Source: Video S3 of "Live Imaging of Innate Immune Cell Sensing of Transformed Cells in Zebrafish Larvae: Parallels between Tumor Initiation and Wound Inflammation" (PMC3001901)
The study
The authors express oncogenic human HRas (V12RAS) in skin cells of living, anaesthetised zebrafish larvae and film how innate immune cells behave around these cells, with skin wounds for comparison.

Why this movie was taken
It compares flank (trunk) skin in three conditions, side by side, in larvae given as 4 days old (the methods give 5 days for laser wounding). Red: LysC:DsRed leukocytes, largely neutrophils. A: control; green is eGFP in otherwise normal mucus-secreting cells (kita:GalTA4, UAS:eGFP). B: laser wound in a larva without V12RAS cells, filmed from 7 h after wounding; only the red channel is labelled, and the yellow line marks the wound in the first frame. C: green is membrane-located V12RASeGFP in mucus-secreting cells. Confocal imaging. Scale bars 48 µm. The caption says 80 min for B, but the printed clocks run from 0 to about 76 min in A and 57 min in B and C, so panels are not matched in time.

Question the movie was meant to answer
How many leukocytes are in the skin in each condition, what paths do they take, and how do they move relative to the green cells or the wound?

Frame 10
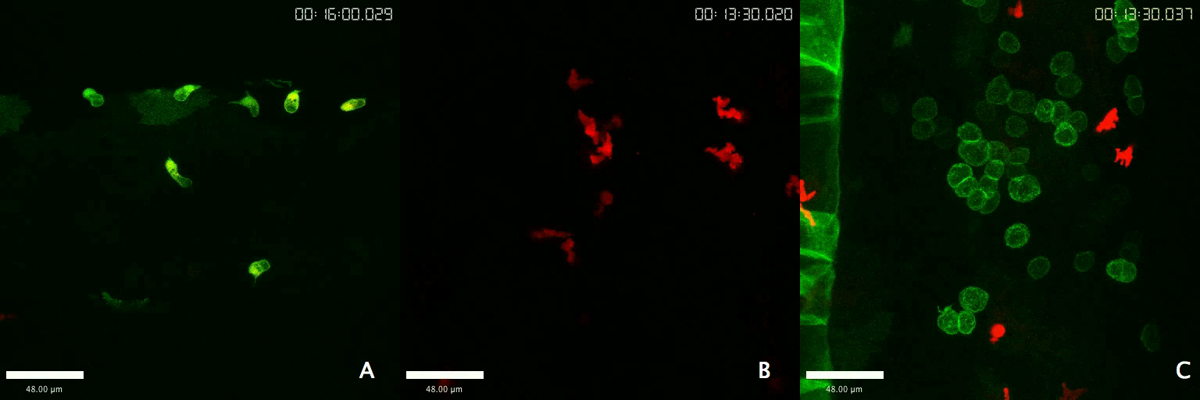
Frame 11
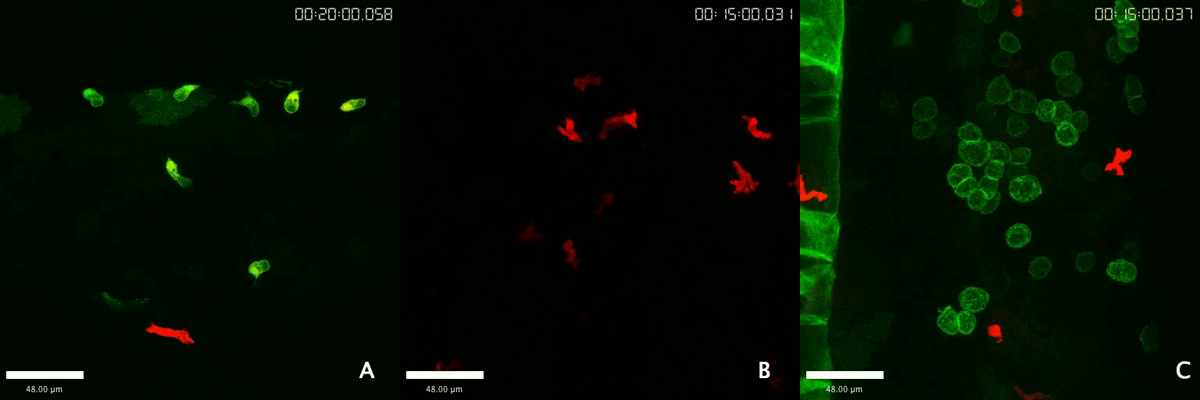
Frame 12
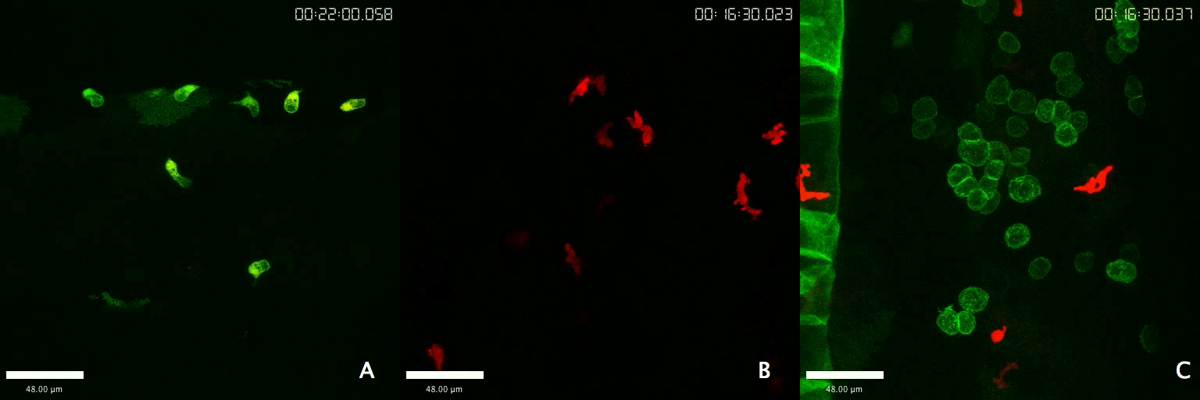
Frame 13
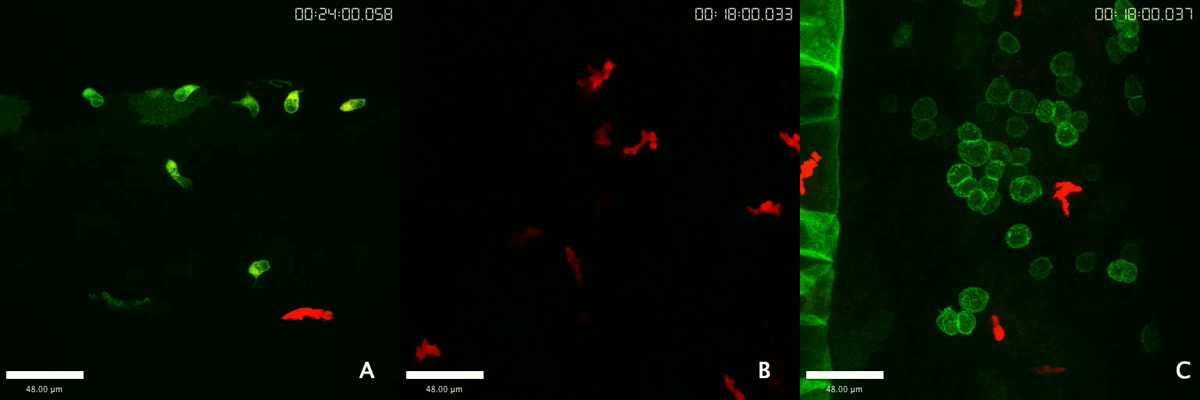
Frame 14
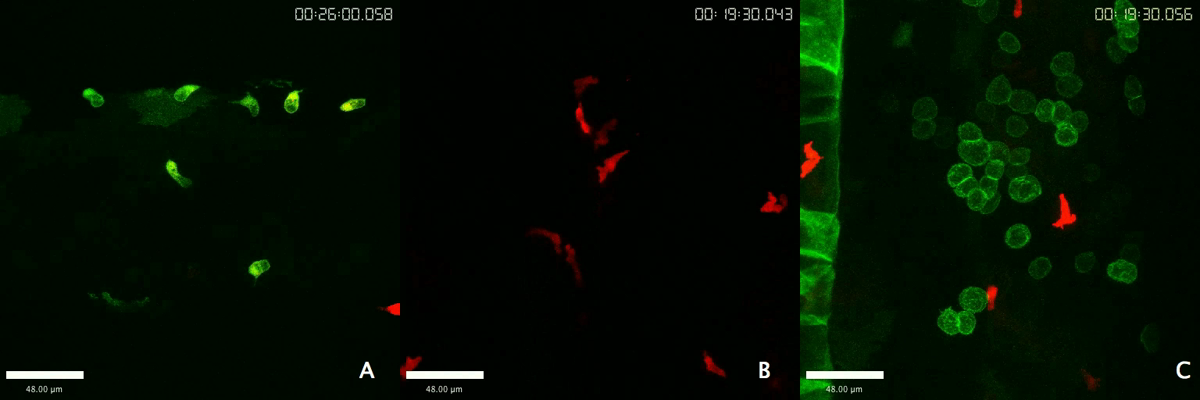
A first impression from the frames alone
One leukocyte probably makes a long climb, a right-angle turn, a straight run to a V12RAS pair, a stop, then a move to the next group. Seen: a leukocyte at the box-like tissue climbs it slowly in frames 10-17, turns about 90° at the level of a V12RAS pair, runs almost straight for roughly 50 µm, halts at the pair for about 20 min while remodelling, then crosses to the larger group. Identity is inferred from continuous positions, with no similarly bright cell crossing the path. Inference: turning at the level of the pair and stopping there suggests a switch from tissue-guided movement to a local cue. A straight guiding structure or a physical trap could give the same track. The notes cover the last part of the approach, the stay and the onward move; the linked climb and turn make the track more informative.

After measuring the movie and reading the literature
Leukocyte leaves its route to visit oncogenic cells
In young zebrafish skin, one white blood cell left a straight route, turned sharply towards a pair of cancer-gene cells, stayed close for most of 20 minutes and moved to the next group, behaviour the authors already describe for this same movie.

What cannot be tested comes first: this movie has no signal sensor, no depth and no inhibitor, so why this one cell turned stays inferred.

What is seen is sound. One leukocyte in the V12RAS larva travels up a box-like labelled tissue (57.6 µm in 9 min, directness 0.99), nearly stops for 3 min, turns by 78°, runs 58.5 µm in 7.5 min and parks beside a pair of V12RAS cells. The standstill lasts 9 min. It then backs off, returns, slides over the pair and crosses to the larger group; in all it is within 2 µm of the pair for 18 min. Drift is negligible, and the bright object is continuous from the entry on. The climb is not slow and is partly clipped by the edge.

Two details change the reading. Before leaving, the cell lays a side arm along a cross-wall of the tissue. And a dim green cell lies beneath the parked leukocyte, beside the pair. Of the two leukocytes that passed this wall, only one took the path to the pair, so neither the wall nor the pair compels a turn; the other cell may lie deeper or shallower.

A local cue is the likeliest contributor, at about 60%. In Video S12A at least two leukocytes leave the midline and contact a clone. Under DPI they stay near the midline and reach none of the large lower clusters in sampled frames, as the paper reports. Against it: in S12A some leukocytes run past a clone along the midline, DPI-treated cells still linger at V12RAS cells on the midline, and a straight exit would meet green by chance in 28-55% of cases. My speed comparison found no robust slowing near green cells, and its pause detector failed its positive control.

The source paper already states the finding for this movie: cells are distracted from patrolling, turn towards V12RAS cells, slow on contact and move to another clone. The visit fits its early-stage retention data. Figure 2F and 2I show the same field without a footprint over this pair, unlike the footprint rebuilt from the movie, so this individual track is unplotted, probably because another time stretch was used. A 2015 study again describes brief visits followed by moves to adjacent clones. All that is left is a wall-aligned arm before one turn, in one cell.

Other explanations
1. Structural turn at the cross-wall, as sole cause about 20% (may contribute). For: in frames 17-18 the side arm overlies the wall just before exit. Against: the run continues about 50 µm beyond the tissue with no visible guide, and the other climber crossed the same wall in frames 25-26 and went on upward; it may be at another depth, and an unlabelled guide cannot be seen.
2. Undirected walk and chance encounter, about 20%. For: chance hit rate 28-55% (35-52% for horizontal exits); pauses also occur away from green (S3C frames 21-27 at 21 µm; wound panel frames 1-10). Against: it backed off and came back, then went to a second group; one cell cannot settle it.
3. Physical trap at the pair: unlikely; it backs off freely in frames 30-31 and later slides past.
4. Identity swap: unlikely for frames 16-39; the link from frames 1-4 to frame 8 is less sure.
5. Overlap in depth rather than contact: not excluded; the panel is a projection.

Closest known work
PMC3001901 (source, opened): same behaviour stated for the same movie; it does not describe this one cell or the wall at the turn. PMC4585460 (EMBO J 2015, opened at passages): neutrophils stay briefly at one pre-neoplastic clone and then visit adjacent clones; contacts <1 to >90 min; also diverted from wounds; no structural turn in passages read. PMC7226149 (review, opened at one passage): cites Feng et al. for leukocyte recruitment. PMC4221567 and PMC6125480 (abstracts only): neutrophil recruitment to HRas- or Kras-transformed cells. Left as new: only the wall-aligned arm before the turn, in 1 cell.

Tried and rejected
Automatic detection of pauses (9 min or more within 6 µm) near and far from green in S3 and S12: rejected, because it missed the target cell's own halt (failed positive control) and in S3A counted title text as cells. Step speeds near/far in S3C: 1.5 vs 2.9 µm/min with the box tissue counted as green, but 2.3 vs 2.4 without it. In S12 the near/far medians were 5.4 vs 3.2 (control), 2.9 vs 2.8 (DPI), 10.2 vs 9.1 (DDC), 17.0 vs 3.2 (DUOX, 3 near steps). None shows slowing near V12RAS cells; these go against a general slowing claim, though the tracking is unreliable. Drift and repeated frames excluded. S14 and S2A hold too few leukocytes. S12A/S12B were read by eye from frames 3-5 min apart, not tracked.

